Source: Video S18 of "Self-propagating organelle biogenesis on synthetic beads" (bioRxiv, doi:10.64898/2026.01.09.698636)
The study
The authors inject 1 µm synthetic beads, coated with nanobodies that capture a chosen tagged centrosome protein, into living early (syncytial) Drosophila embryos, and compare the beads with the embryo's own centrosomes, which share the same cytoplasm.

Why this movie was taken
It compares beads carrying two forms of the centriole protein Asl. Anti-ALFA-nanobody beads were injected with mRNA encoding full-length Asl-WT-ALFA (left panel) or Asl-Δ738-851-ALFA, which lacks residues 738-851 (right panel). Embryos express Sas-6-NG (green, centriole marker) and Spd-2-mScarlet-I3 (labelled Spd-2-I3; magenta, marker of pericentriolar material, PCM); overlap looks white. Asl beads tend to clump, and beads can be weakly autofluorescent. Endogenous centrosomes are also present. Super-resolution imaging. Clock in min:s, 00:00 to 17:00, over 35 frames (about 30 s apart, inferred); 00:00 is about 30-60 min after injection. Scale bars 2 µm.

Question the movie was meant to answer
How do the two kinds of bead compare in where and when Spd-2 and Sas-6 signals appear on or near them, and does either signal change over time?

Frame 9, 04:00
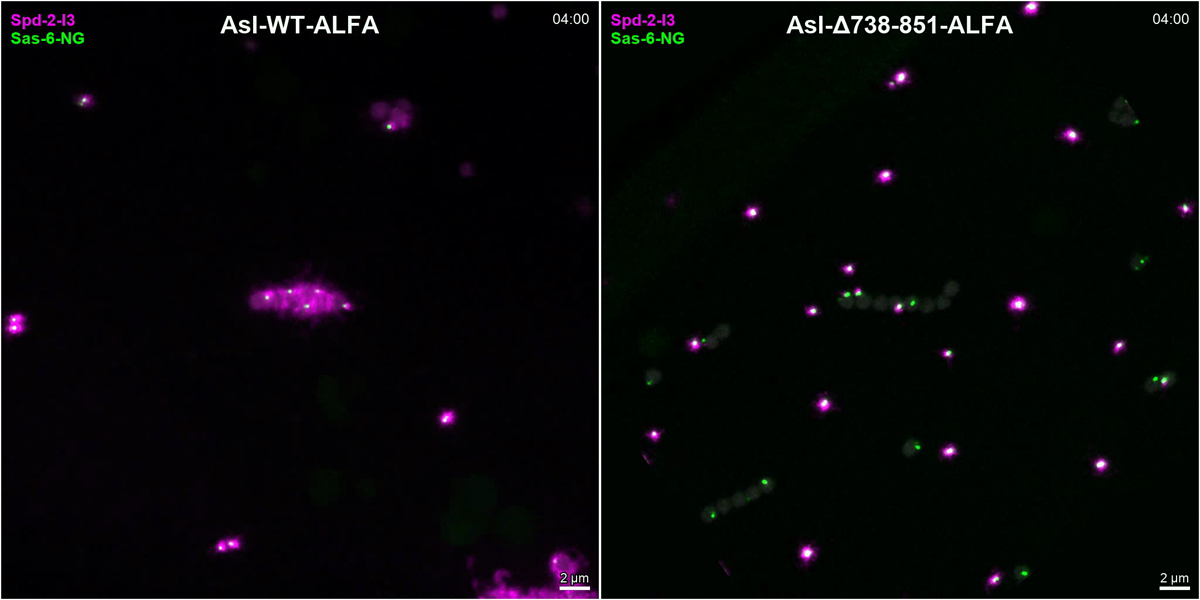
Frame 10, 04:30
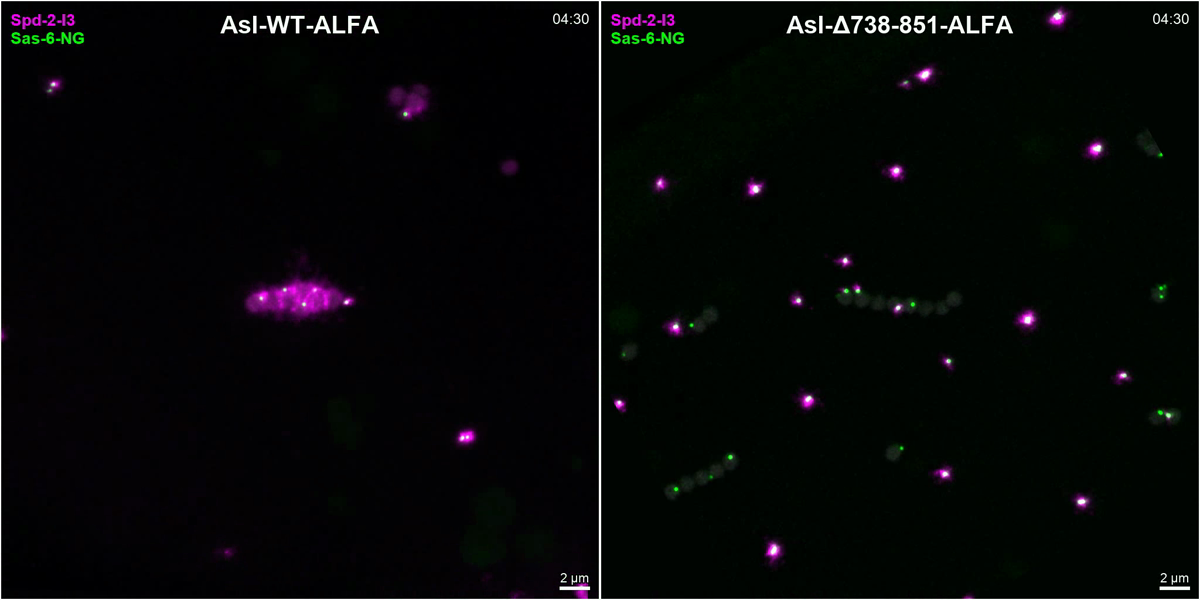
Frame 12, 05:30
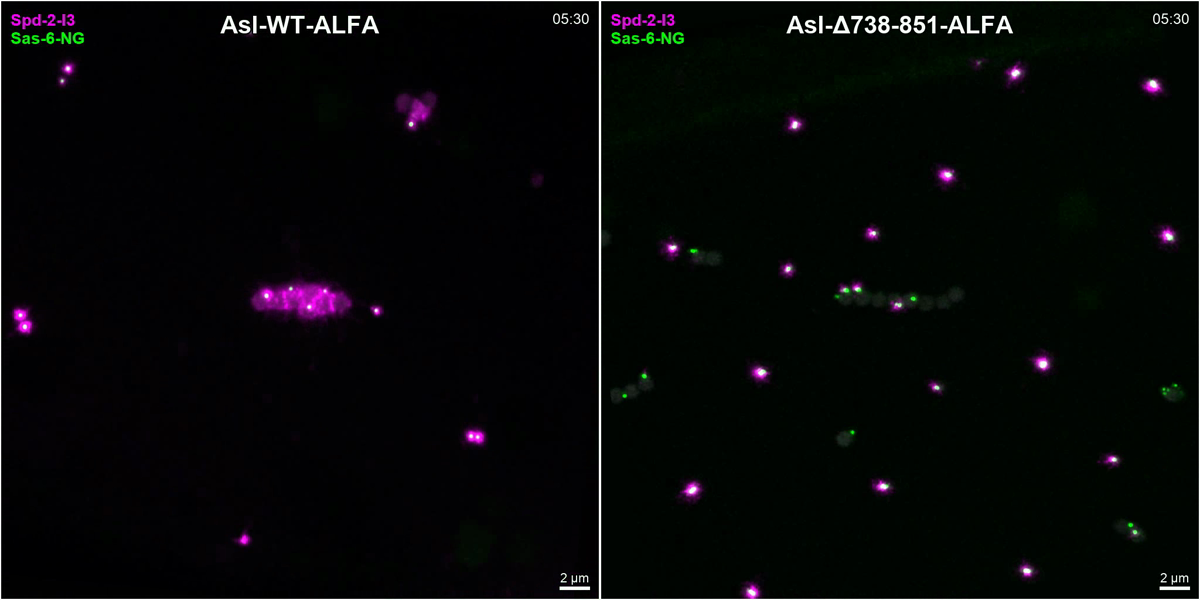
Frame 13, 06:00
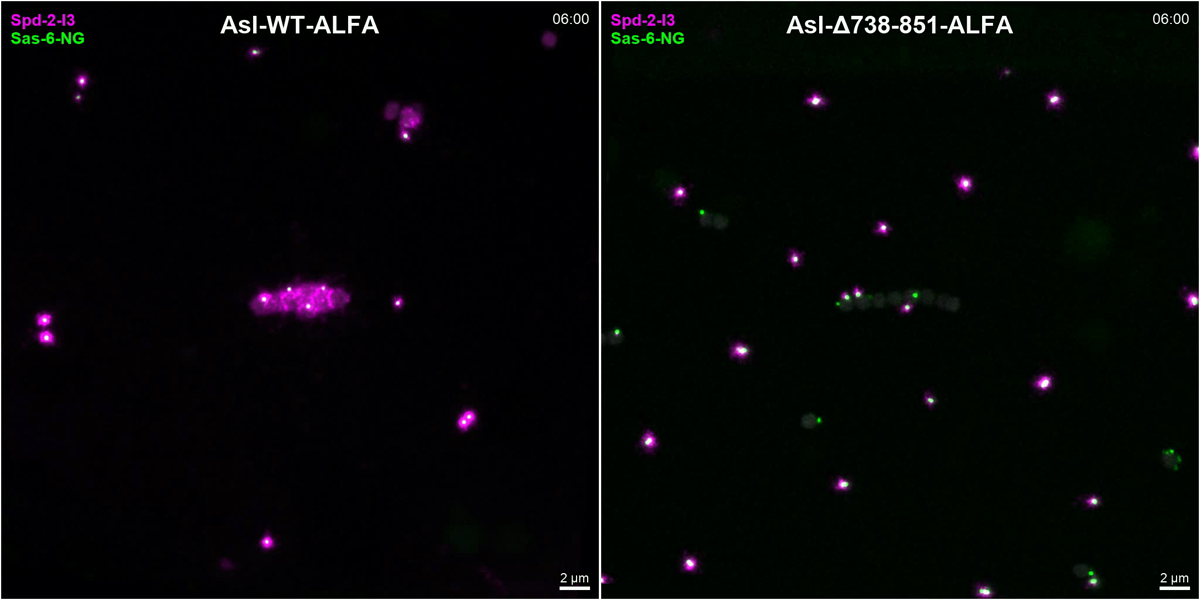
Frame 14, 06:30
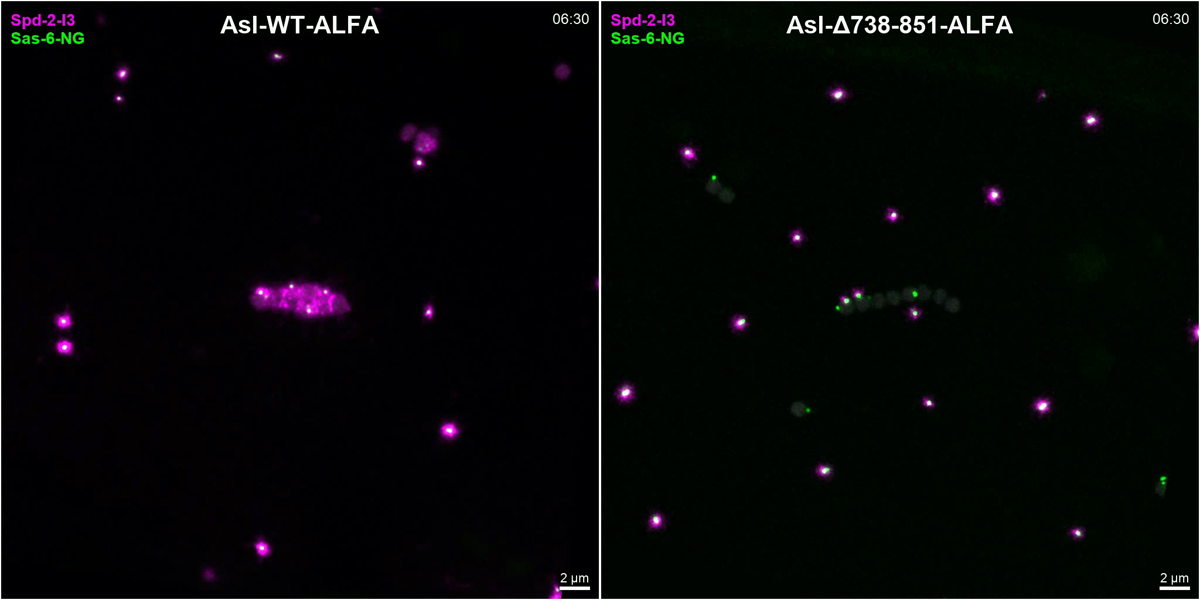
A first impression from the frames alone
One site on the WT clump seems to go through two rounds of Sas-6 focus, Spd-2 gain and release, about one cycle apart. Seen: the tip carries a small, Spd-2-poor Sas-6 focus that gains its own halo around frame 9 and moves clear by frame 12. The tip then looks empty until a faint Sas-6 focus without a halo appears there at about frame 22 and strengthens. It gains a little Spd-2 near frames 33-34 and is clear of the beads at frame 35. The releases are about 11.5-12 min apart, close to the interval between the two rounds of free-pair splitting (about 03:30-04:00 and 15:00-15:30). Inference: one bead site may produce a centriole-like body once per cycle. The notes record both releases but not the reappearance between them. It also bears on docking: an endogenous centrosome that merely undocked would not explain a new focus growing in place. Caveats: one site, a faint start, and rotation about the clump's long axis could bring an existing focus into view.

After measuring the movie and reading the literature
One bead spot releases two centriole-like particles in turn
In one filmed embryo, one spot on a cluster of coated beads released a centriole-like particle, showed no detectable centriole signal for about four and a half minutes, grew a new focus in the same place and released it about 12 minutes after the first, close to one cycle of the embryo's own centrosomes.

Tests that the claim needs but which were not run come first: no raw z-stacks, no third cycle, no bleaching of an empty tip, and no permutation test for site matching. The call limit is reached.

Beads coated with Asl make centriole-like particles that leave their surface. Does one place on a clump do so twice? At the right tip of the wild-type clump, one of one site named, it does. A Sas-6 focus brightens, collects Spd-2 on its outer side and leaves between frames 10 and 11. For nine frames the tip stays at the bead baseline (6-10, against 154 before release). A new focus appears there at frame 20, two frames earlier than reported, rises until about frame 27, gains a weaker Spd-2 cap and is off the bead at frame 35. The releases are 12 min apart. The first free pairs to split do so at about 03:00 and 15:00, but pairs differ by up to about 2 min, so the match to the cycle is loose.

No focus was seen to dock. A released particle passed about 30 px away while the new focus appeared, but it can be followed separately. Neighbouring foci did not turn, and an end-on tip is little affected by spin. The rise and plateau resemble daughter growth in natural centrioles (PMC5881511).

Other sites give mixed evidence. Of six second-round foci on the clump, only this one is released before the film ends. Three of five first-round sites refill in place; two are followed by foci 6-8 px away, and one new focus has no predecessor. At two of the sites the next focus is visible as the first leaves, so a left-behind daughter may seed it. In Video S20, all eight Asl foci of one clump leave and eight return within about 0.3 um, three of them over a weak residue. A Sas-4 tip in the same movie also empties and refills, but abruptly (27 to 155 in one frame), which fits a focus shift as well as growth. S17 dots shift on one bead; S16 was not scorable.

The paper shows particles arising from Plk4 and Sas-6 dots, Plk4 pulsing on those dots (Fig 5), and scoring of the same beads in NC11 and NC12 (Fig S7 legend). Fig 6C is one still of this clump. Fig 7 and S7 were not opened as images. Repeat production is thus known; what is left as new is the sequence at one site. Cause, any seed below detection, and a strict once-per-cycle rule are untested.

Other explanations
1) Rotation or z-shift reveals an existing focus (about 0.12). For: the clump tilts a few degrees; S18 z-coverage is not stated; in S20 left the tip signal jumps 27 to 155 in one frame, faster than smooth growth. Against: an end-on tip is least affected by spin, neighbours stay put, and the S18 rise takes about 3.5 min. 2) Docking of a centrosome or free CLiP (about 0.05). For: origin of the first focus unseen; one released CLiP passes about 30 px from the tip at f20-23. Against: that CLiP is followed separately, and the new focus starts faint and Spd-2-poor. 3) A left-behind daughter or remnant seeds the next focus: a variant of the main reading, about 0.3 for this tip. For: at the left tip and lower site of the clump a second focus is visible as the first leaves; weak Asl residues (20-43) persist at about 3 of 8 S20 sites. Against here: nothing above bead baseline for 4.5 min; a seed below detection is not excluded. 4) Repeated frames, bleaching or scaling: rejected as cause; frame differences never approach zero and neighbouring foci stay bright while the tip is empty.

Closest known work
Nearest opened: the source preprint 10.64898/2026.01.09.698636 (passages): CLiPs arise at Plk4/Sas-6 foci and beads produce CLiPs in successive cycles; what is left as new is only the single-site sequence empty, refill, second release. PMC5881511 (opened, passages): Sas-6 enters daughters linearly in early S-phase and stops; same shape, but on natural mother centrioles. Seen in search listings only, not opened: PMC7327525 (Plk4 oscillation), PMC4046630 (Asl licensing), PMC6220262 (CDC20B and centriole release from deuterosomes). PMC8767211 (daughter position on natural mothers): listing only, opening refused for lack of calls. Two planned searches (published version; de novo formation in fly eggs) did not run, so absence from print is not established.

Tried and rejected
First crop missed the clump; not used. S17: Plk4 dots fade and return, but on the end bead from an upper/central to a lower position, against fixed sites unless the chain turned. S16: too small to score by site. S18 mutant chain: bends and turns, sites not matchable. S20 left: axis fit failed in several frames and several interior foci do not leave in round one; only the right tip was scored. Missing and not runnable now (no calls left): permutation test for S20 and S18 matching, three-cycle tracking, raw z-stacks, count in control panels.

